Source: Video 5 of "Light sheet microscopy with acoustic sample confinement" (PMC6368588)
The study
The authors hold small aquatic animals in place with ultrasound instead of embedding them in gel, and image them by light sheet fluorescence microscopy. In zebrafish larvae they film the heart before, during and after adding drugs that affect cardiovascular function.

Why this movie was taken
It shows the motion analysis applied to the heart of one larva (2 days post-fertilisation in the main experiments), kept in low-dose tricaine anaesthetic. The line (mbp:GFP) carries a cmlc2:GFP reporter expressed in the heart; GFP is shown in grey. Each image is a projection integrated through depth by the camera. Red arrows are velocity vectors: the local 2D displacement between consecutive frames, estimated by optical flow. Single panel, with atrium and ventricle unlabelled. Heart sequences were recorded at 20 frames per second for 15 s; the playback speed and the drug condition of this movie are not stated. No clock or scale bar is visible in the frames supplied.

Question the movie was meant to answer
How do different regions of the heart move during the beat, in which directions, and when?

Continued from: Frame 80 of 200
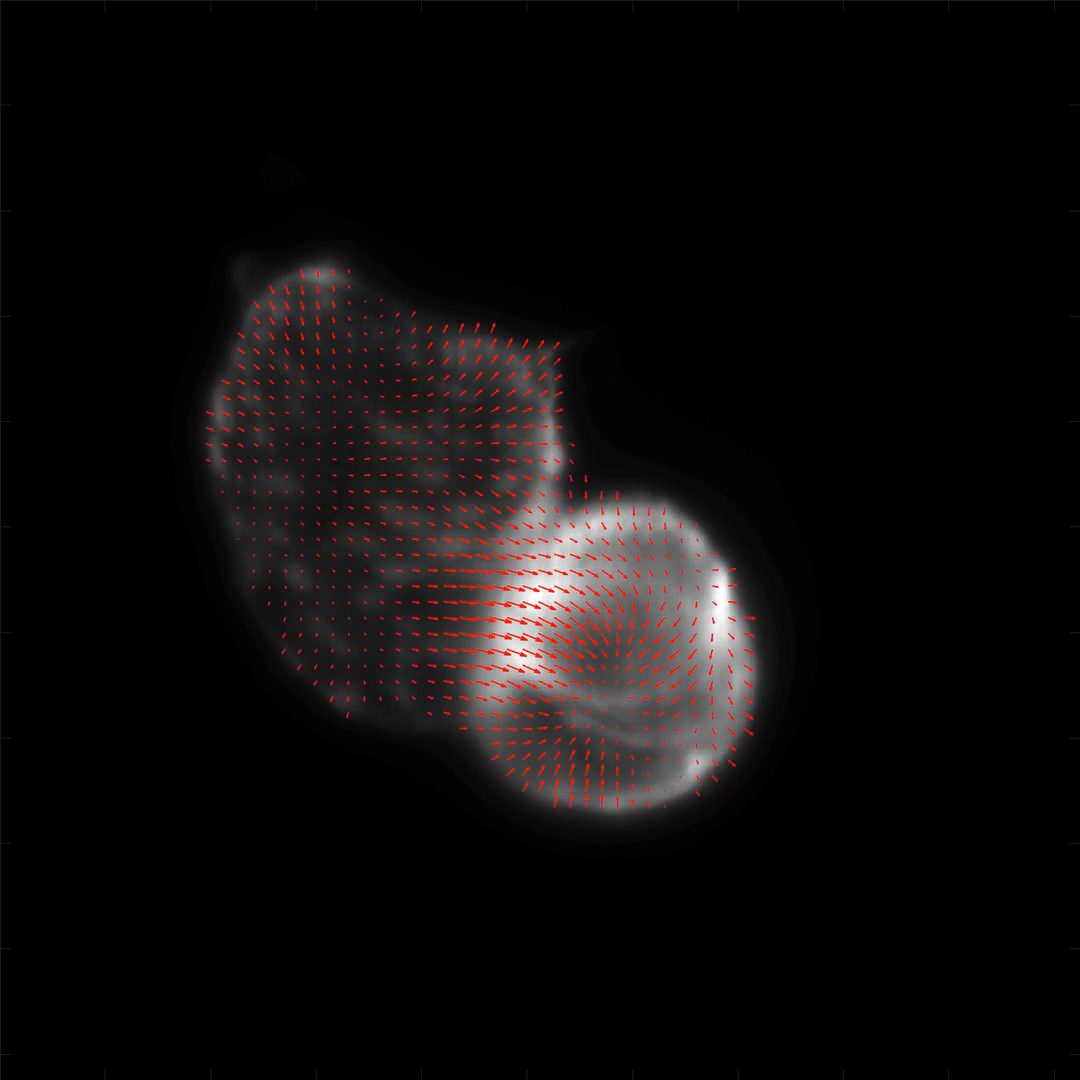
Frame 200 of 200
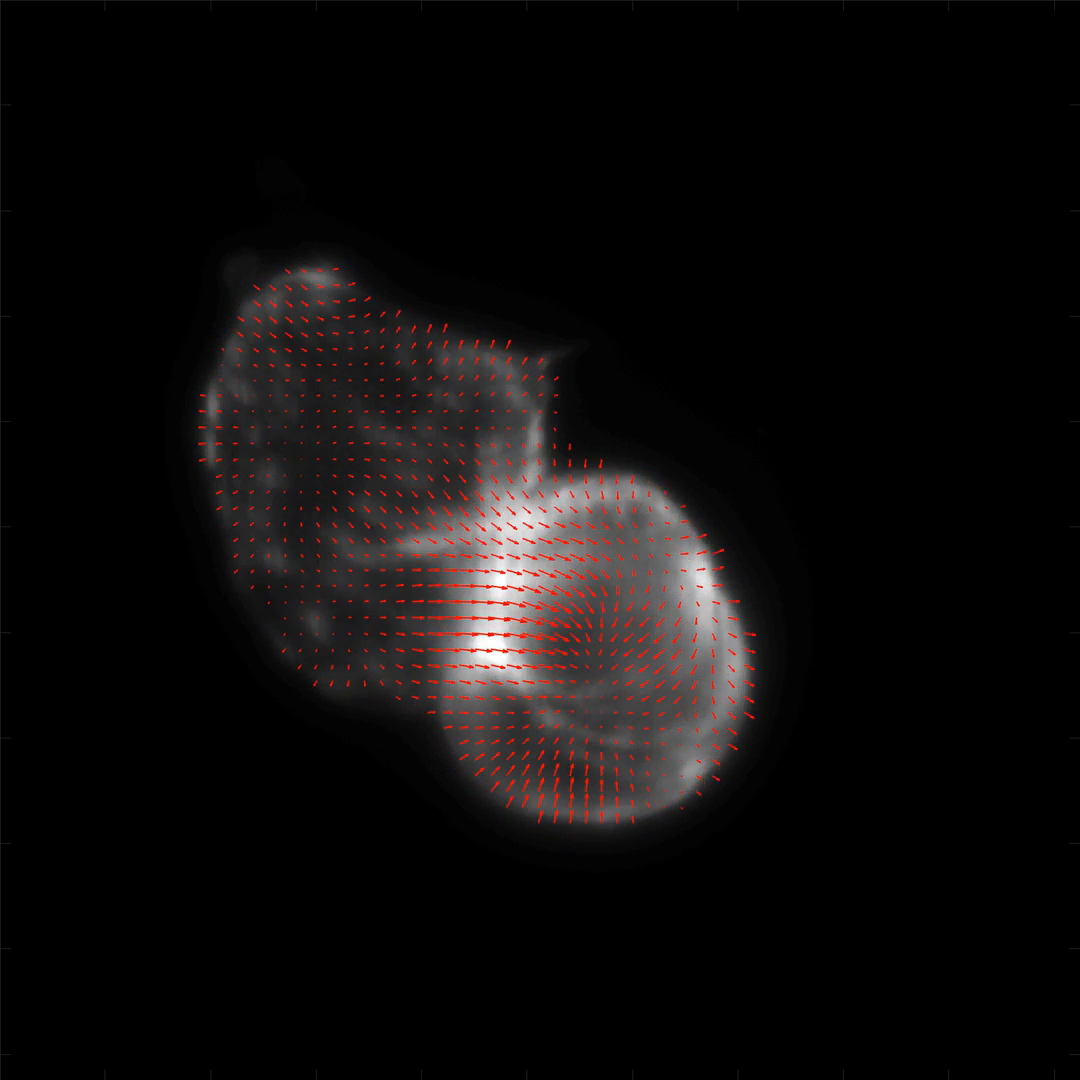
The heart repeats the same cycle, with ejection just under way as the atrium refills. Ventricle and atrium sit about one frame earlier in the beat than at frame 80, which fits roughly 13 beats at the earlier rate. The chambers show no sustained loss of size or contraction: the ventricle still shortens by about a quarter between shoulder and apex in each beat.

Atrial contraction and relaxation both seem to progress toward the canal. The infolded muscle first brightens well above the canal, then reaches it as a narrow band, and the far wall already expands while that band persists. This strengthens the earlier inflow-to-canal reading, although mechanical unfolding could mimic a wave.

The ventricle starts systole by narrowing: its canal side and outer wall approach each other and its apex rises while the shoulder still bulges. The shoulder then falls, passing the middle of its travel about half a frame after the canal side on average. Pressurised blood, or later activation, could explain this delay. The apical rise at the end of filling in frame 3 may therefore include the first shortening, but the ventricle had not shrunk by then and its canal side was not yet moving inward.

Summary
Cardiomyocytes of a two-chambered larval heart, labelled by cmlc2:GFP, alternate contraction between a thin, dim chamber (probably the atrium) and a brighter, compact one (the ventricle). At frame 1 the ventricle is already filling and the atrium already folding. The ventricle is near full by frames 2–3, ejects through frames 4–8 and begins to relax at frame 9. As it fills, its muscle spreads and dims while the atrial wall folds inward. As it ejects, it shortens by about a quarter between shoulder and apex, its muscle crowds and brightens, the canal side moves into the ventricle, and the atrium re-expands. Blood is unlabelled, so flow is inferred.

The kymograph shows the canal-side wall returning about 22 times at even spacing, roughly 9.3 frames per beat, varying by only about 0.1 frame. At 20 frames per second, if none were dropped, that is 0.47 s, or just under 130 beats per minute, over 10 s. No beat is missing and no chamber visibly weakens. Pacemaking and conduction therefore appear stable, though small delays would be missed, and no drug effect can be assessed.

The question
The movie answers it partly. During filling (frames 1–3 and 10) the shoulder and canal side move outward, the canal side toward the atrium; the far outer wall first moves outward, then toward the canal. During ejection (frames 5, 43 and 200) the canal side makes the largest inward movement, the apex rises, and the shoulder falls slightly later. The far outer wall drifts outward, so the chamber also swings sideways. The atrium draws in first on its concave side and at the pole and flank far from the ventricle (frames 10 and 1), then at its lower margin, while the far pole already re-expands (frame 3). It expands during ventricular ejection. Direction and phase are clear to about one frame. Active contraction, passive stretch and traction are not separable in a depth projection, and arrows can follow brightness changes.

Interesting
The canal side works like a piston, moving toward the atrium in filling and into the ventricle in ejection (frames 3, 5 and 200). It may help draw blood into the atrium. The motion is certain; the suction is a guess. Some atrial refilling could instead be backflow, since simulations of zebrafish hearts at 40–50 hours show reversed flow across the canal during ventricular contraction (PMC3751826). Imaging labelled red cells at the venous inflow and canal, with ventricular contraction briefly stopped optogenetically, would separate these.

The bright fold in the concave atrial wall travels toward the canal over about three frames, roughly 0.15 s at 20 frames per second. This could follow conduction from the inflow, or simple buckling. I am confident of the travel and unsure of its cause. Fast calcium imaging, compared with wall motion and repeated with contraction uncoupled, would separate them.

The ventricle narrows before its shoulder falls (frame 200, then 5 and 43). Later activation, or pressurised blood bulging that wall, could explain it. The order recurs across beats, but the mean lag at mid-travel is only about half a frame. High-speed volumetric imaging with voltage mapping would show whether activation reaches the shoulder late.

